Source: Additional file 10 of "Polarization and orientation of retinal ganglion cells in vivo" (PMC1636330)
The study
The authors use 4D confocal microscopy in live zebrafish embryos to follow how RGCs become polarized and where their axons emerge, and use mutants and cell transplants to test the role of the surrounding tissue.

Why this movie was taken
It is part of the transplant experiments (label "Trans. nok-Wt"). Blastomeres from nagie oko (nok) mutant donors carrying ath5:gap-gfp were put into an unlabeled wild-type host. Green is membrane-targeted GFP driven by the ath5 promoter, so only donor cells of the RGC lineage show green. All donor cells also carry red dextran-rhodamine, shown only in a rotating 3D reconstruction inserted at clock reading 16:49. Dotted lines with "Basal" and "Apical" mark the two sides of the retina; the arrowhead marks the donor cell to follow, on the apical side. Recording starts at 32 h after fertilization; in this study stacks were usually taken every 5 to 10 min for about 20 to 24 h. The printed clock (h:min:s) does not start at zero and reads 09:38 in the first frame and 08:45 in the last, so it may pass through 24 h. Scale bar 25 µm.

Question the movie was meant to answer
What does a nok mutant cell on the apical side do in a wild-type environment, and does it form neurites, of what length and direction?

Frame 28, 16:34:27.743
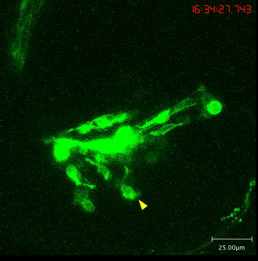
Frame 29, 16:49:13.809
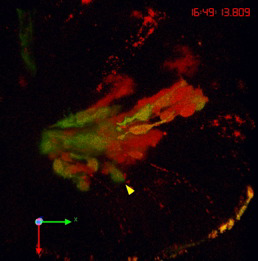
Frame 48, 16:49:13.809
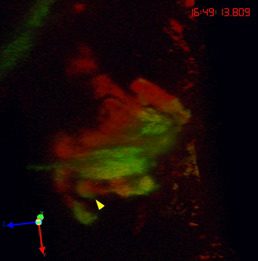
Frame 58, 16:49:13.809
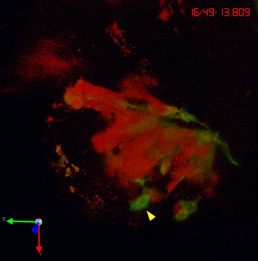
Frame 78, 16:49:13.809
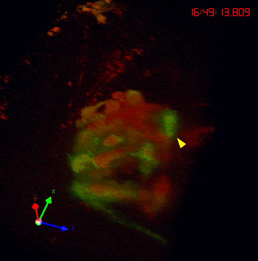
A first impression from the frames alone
An apical mutant cell stays spherical for about 13 hours, then respreads without visible daughters. Seen: a bright sphere at the apical surface by 16:04 remains single until about 05:00, flattens by 05:30, and is angular but still outlined by membrane at 08:45. Known: retinal progenitors round up at the apical surface for mitosis, which is far shorter in controls. Inference: prolonged arrest followed by slippage, stress rounding with recovery, or an apical postmitotic ath5-lineage cell such as a photoreceptor precursor could each produce this. Recovery into a spread shape is less expected for a dying cell. Another rounded profile stood nearby for the first hours, so the sphere's origin needs tracking.

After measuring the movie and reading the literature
Mutant retinal cell sits round for 13 hours
In a living zebrafish eye, one transplanted mutant cell pulled its body up to the outer surface of the retina, looked like a smooth ball for about 13 hours without visibly dividing or breaking up, and then became angular; whether it was waiting, stuck in division or injured cannot be told, because its nucleus was not labelled.

First the limits: this is one cell in one embryo, with no nuclear, cell-cycle, death or fate label and no wild-type-donor control movie. The behaviour can be shown; its cause cannot.

The behaviour is real. The cell that will become the ball starts as a bright spindle with its soma in mid-column, a thick process to the apical surface and a thin one toward the basal side. Over about an hour and a half the soma slides apically, the basal process thins behind it, and at 16:04 it is a smooth sphere. The round profile nearby in early frames is another, dimmer cell. The sphere is found in 52 of 52 green frames until 05:00, with an axis ratio of at least 0.8 in 48; the four exceptions are isolated. From 05:15 it changes: one elongated, two-lobed frame, then an angular cell. One segmentation suggests an abrupt change, but a looser one keeps it fairly round for two more frames, so reshaping probably takes about two hours. An apparent shrinkage at 23:23 is a whole-image brightness change.

Climbing apically and rounding is how a progenitor prepares to divide, but a control zebrafish retinal mitosis takes about 30 min (I could not time one in these movies). Thirteen hours would need an extreme arrest followed by slippage. A hidden division is not excluded, since images are projections and partly saturated, yet no separate daughters appear. Injury with recovery is also possible.

I favour, at about 45%, a cell outside mitosis that moved apically, lost its polarized form and waited. Photoreceptor precursors have been seen basally before apically, and horizontal cells migrate both ways. The source paper reports that most ectopic nok RGCs in wild-type hosts fail to grow long neurites or misdirect them. Another round cell with a darker centre sits at this spot for about three hours. Against this, photoreceptor precursors are columnar, and a comparable apical cell in the has movie bears filopodia and was round in only 1 of 16 sampled frames.

No similar lasting sphere was seen in 0 of 5 other movies, four of them only sampled. The paper discusses a different cell of this movie; Figure 10 does not mark the sphere and no passage I read mentions it. What is left as new is a single unreported example within a known class, apical cells that fail to differentiate. Histone and cell-cycle labels would decide between waiting and arrest.

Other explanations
1. Mitotic arrest then slippage, or a failed or hidden division, about 25%. For: rapid apical translocation then a sphere is the usual prelude to mitosis; frame 153 looks two-lobed and a daughter could lie behind in projection. Against: 13 h against about 30 min for a control retinal mitosis (published example, not measured here); reshaping takes about 2 h; no separate daughters. Documented zebrafish precedent is at least 144 min in stil mutants; nothing found links nok to arrest. 2. Stress, sublethal injury, slow death or detachment, about 25%. For: loss of processes, smooth ball at the clone edge, many hours of laser exposure, whole-image change in the middle. Against: no fragmentation seen, GFP kept, angular shape and a thin process regained. 3. Different cells in succession, about 5%. Against: found in 52 of 52 frames, median step 1.1 px. The weak points are an 8.6 px step over the rotation gap and the display change at frame 129; neighbours match across both by eye.

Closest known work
Nearest: PMC1636330 (source; opened in passages, Fig 10 viewed): apical ath5 cells that fail to form long neurites. New here: one such cell is a smooth, process-free ball for about 13 h and then respreads. PMC3814721 (opened, passages): zebrafish retinal cells rounded in mitotic arrest, control mitosis about 30 min, at least 144 min in stil; differs in gene, chromatin evidence and 3 h movies. PMC5767219 (review; opened, passages): photoreceptor precursors seen basally before apically, horizontal cells bidirectional; same direction of movement, different shape. PMC5249142 (opened, passages): late committed precursors dividing apically; no long rounded state in those passages. PMC2791877 (opened, passages): returned passages did not bear on this. PMC4529032 and PMC8356022: search openings only, not opened.

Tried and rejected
Succession of different cells: unlikely after frame-by-frame tracking. Shrinkage at 23:23: coincides with a whole-image intensity change. Early round neighbour as origin: rejected, the bright spindle cell becomes the sphere. Abrupt flattening at 05:15-05:30: not supported by the looser segmentation, change takes about 2 h. Nucleus from radial profiles: not usable, projection and saturation. Timing a normal mitosis in a sister movie: tried on S9 frames 99-114, no clear division found, so the 30 min comparison is from the literature. Rotation as a side view: rounded red cells at the apical end, nucleus not resolved. Two plotting runs failed and were replaced by view_frames.

